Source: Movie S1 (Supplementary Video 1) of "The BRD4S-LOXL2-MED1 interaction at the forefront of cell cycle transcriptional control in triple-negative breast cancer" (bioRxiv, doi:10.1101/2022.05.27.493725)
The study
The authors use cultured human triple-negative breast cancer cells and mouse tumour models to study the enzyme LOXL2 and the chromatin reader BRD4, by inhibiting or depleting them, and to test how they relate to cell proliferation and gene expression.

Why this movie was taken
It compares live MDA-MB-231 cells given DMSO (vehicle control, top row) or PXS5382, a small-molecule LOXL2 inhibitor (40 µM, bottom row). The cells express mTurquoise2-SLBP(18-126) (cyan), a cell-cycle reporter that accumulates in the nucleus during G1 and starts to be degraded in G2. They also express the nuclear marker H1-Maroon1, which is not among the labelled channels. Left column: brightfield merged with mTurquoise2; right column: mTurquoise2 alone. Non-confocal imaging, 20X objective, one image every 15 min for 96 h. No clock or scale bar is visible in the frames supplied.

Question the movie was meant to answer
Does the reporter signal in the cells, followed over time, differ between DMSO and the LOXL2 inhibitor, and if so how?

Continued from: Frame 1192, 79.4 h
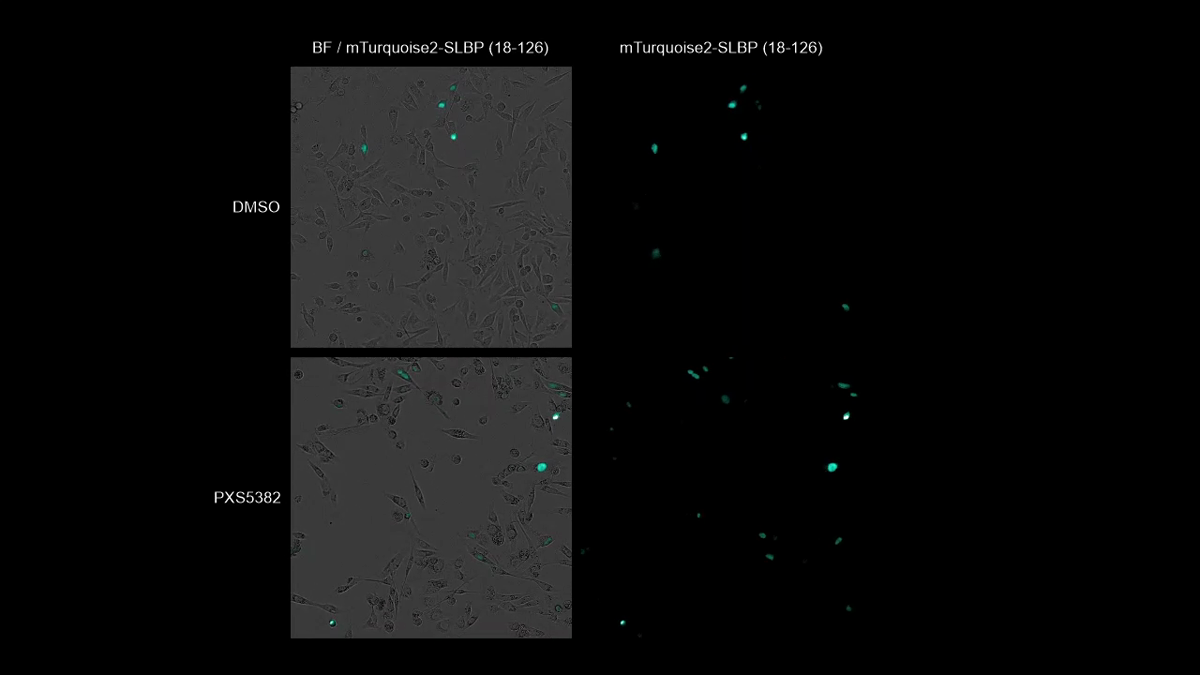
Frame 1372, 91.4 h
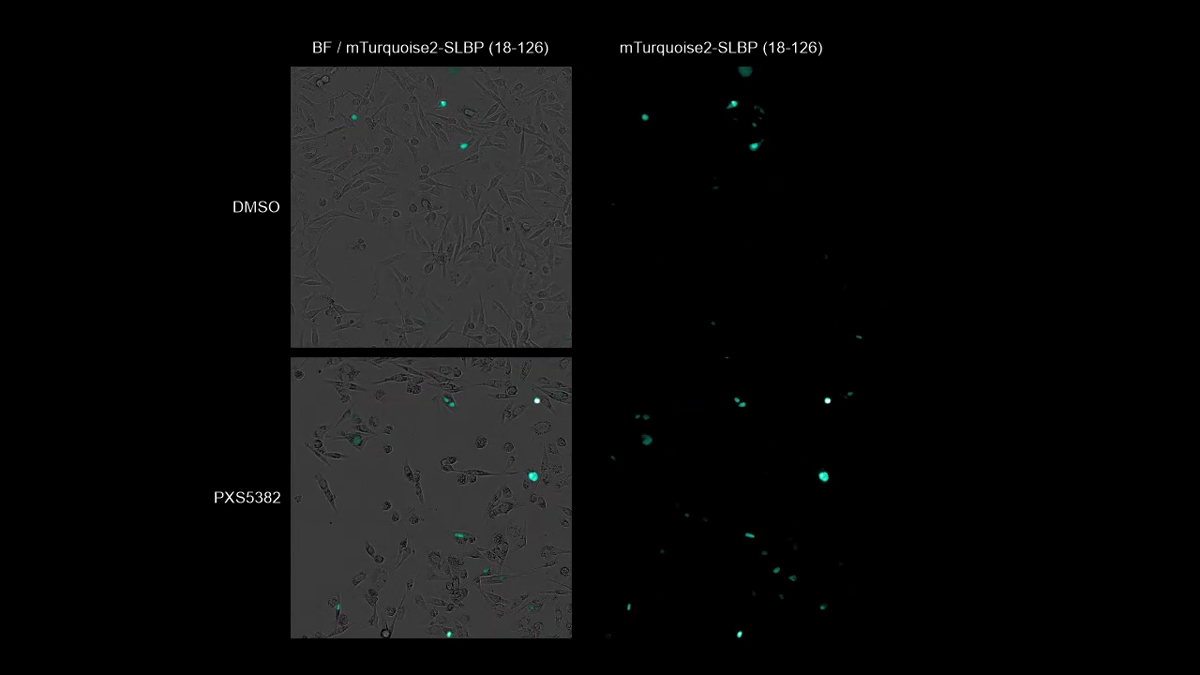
Toward the end, more PXS5382-treated nuclei than DMSO nuclei hold SLBP fragment (about 18 against 8) despite a sparser field. This supports slower passage to G2 under LOXL2 inhibition, with G1 and S still indistinguishable, but several losses in this interval look like cell death or detachment rather than cycling.

In DMSO, the lower-left nucleus becomes patchy from about 81 h, breaks into pieces by 87 h and is nearly gone by 89 h, within a granular cell body; degeneration fits at least as well as degradation at G2. The brightest upper labelled cell stays round, shifts abruptly at about 83 h and loses all its signal between 85.6 and 85.8 h, far too fast for proteasomal clearance, so it probably detached or lysed. A brightening neighbour moves down near its former place, so similar endpoints hide turnover. The left-hand labelled cell rounds and stays positive, so its earlier dimming was not completed clearance.

Under PXS5382, the two brightest right-hand cells remain filled. The larger one narrows and rounds without dividing, yet its total signal still rises by about 15%, so synthesis continues. The round upper nucleus migrates left and stays labelled. A small nucleus ahead of it condenses into an intense bar, then loses most of its signal within one image at about 90 h, leaving faint bodies and a pale ghost; lysis is likelier than clearance. Unequal reporter expression and few tracked cells still limit the comparison.

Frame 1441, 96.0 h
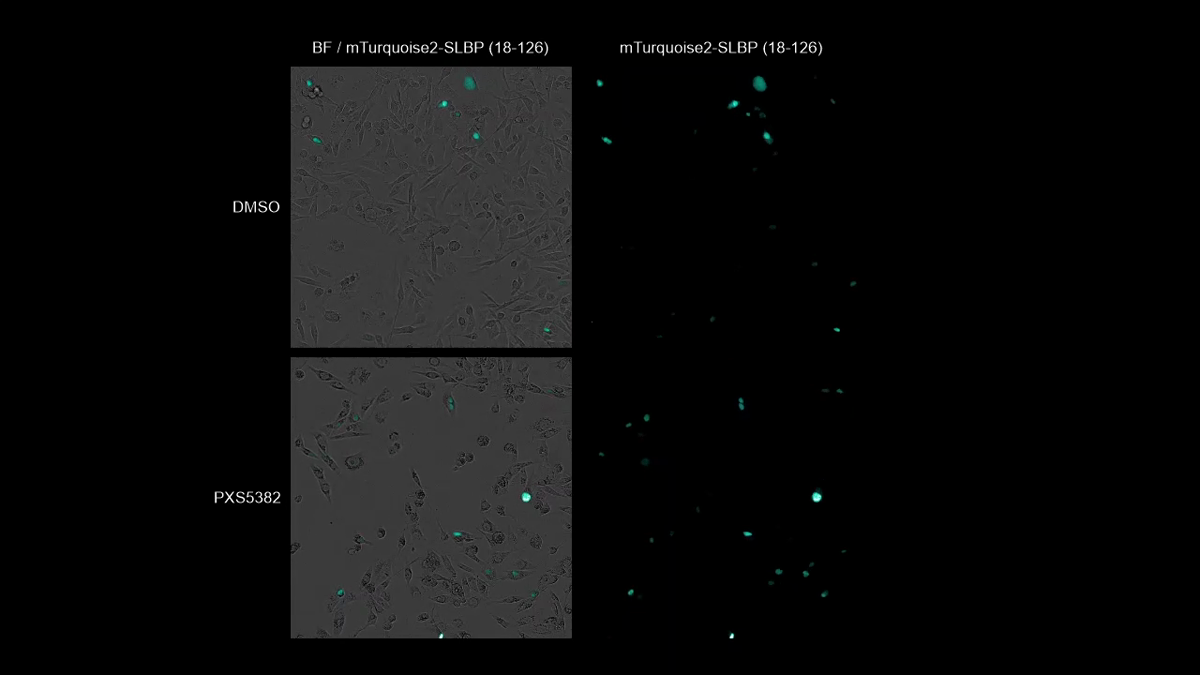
At the end, PXS5382-treated cells still retain SLBP fragment in a larger share of a sparser population, but not all are blocked. The round upper-left treated nucleus fades steadily over 4.6 h without broadening further, so G2 clearance fits better than flattening. The smaller of the two brightest right-hand cells moves quickly to the right, is cut by the edge of the field at 94.8 h and is then out of view, still bright: it left rather than cleared or died. The larger one migrates, briefly elongates and rounds again, still filled; it has stayed labelled and undivided for all 96 h. The two-lobed nucleus turns as a unit, again favouring one cell.

In DMSO, labelled cells enter at the upper edges, and several nuclei at right become faintly visible, by G1 filling or migration. One giant nucleus coming in over the top edge supplies about a third of all DMSO signal by 96 h. Movement therefore inflates this late rise, which brings total signal in the two fields level. Overall, the movie supports delayed progression before G2 under LOXL2 inhibition, without separating G1 from S; unequal expression, cell loss and one field per treatment limit the strength of that conclusion.

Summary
Each MDA-MB-231 cell builds up SLBP fragment in G1 and, in other work, keeps it through S until proteasomal destruction near G2. At 0 h both populations are sparse, mostly rounded and unevenly labelled. Cells settle and spread over the first hours; early gains and losses are largely loose cells moving or dying. Cells divide in both conditions: rounded cells with diffuse reporter yield labelled daughters by about 6.3 and 8.5 h under PXS5382 and by 10.4 h in DMSO.

Over the first 20 h total reporter signal falls alike in both fields, to about a third. The fields then part. DMSO nuclei keep clearing at staggered times (about 15–18 h in the bilobed nucleus, 34–37 h in its neighbour), leaving about 4 labelled and 6% of the starting signal by 43.3 h. Treated signal levels off near 30%, with about 15 nuclei labelled. DMSO cells refill from about 43–55 h and again after 59 h. Some treated cells clear late; one very bright treated cell stays labelled and undivided for 96 h while its signal grows more than twofold after 30 h. By 96 h cells cover about two-thirds of the DMSO field and half of the treated one. Slower passage to G2 fits best.

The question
Partly. Yes, the reporter differs: both populations begin with similar signal, but DMSO cells lose it sooner and more completely. The contrast emerges after about 20–30 h and is strongest around 43 h. It narrows late: at 96 h total signal is equal, though about a third of the DMSO signal is one giant cell that moved in, and a larger share of the sparser treated population stays labelled. Treated nuclei that do clear can do so about as fast as DMSO ones, within a few hours, so the inhibitor seems to delay when cells reach destruction rather than block it in all. In other work, depleting LOXL2 in these cells arrested them mainly in G1 [PMC6937214], which fits, but this movie cannot separate G1 from S or establish that LOXL2 is the target at 40 µM. Unequal expression, dilution, migration, cell death, possible early bleaching and one field per condition also limit it.

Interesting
Some reporter survives into mitosis. Diffuse signal in rounded cells, then labelled daughters, occurs in both treated and DMSO cells, so G2 destruction is often incomplete, perhaps because high expression saturates it. Moderately sure. Tracking H1-Maroon1 with the reporter across expression levels would test this.

One large treated cell stays rounded for nearly two hours, becomes a branching shape at about 6.2 h, then yields two large nuclei that persist and move apart over the next day. It was probably a polyploid cell dividing irregularly and surviving. A giant labelled nucleus in DMSO at 96 h suggests such cells are not drug-specific. Moderate confidence; imaging chromosomes and spindle poles would decide.

The brightest treated cell keeps gaining signal for days without dividing, so it is not simply a slowly fading leftover. It may be arrested with synthesis running on. A DNA-replication marker and drug washout would show whether it is held in G1 or S and can recover.

At 96 h many treated cells look shorter, rounder and more granular, while DMSO cells form long spindles. LOXL2 inhibition might alter adhesion, mesenchymal character or cell health, or lower density may contribute. Moderately sure of the difference, unsure of its cause. Density-matched shape measurements, viability and vimentin staining, and LOXL2 knockdown would help.

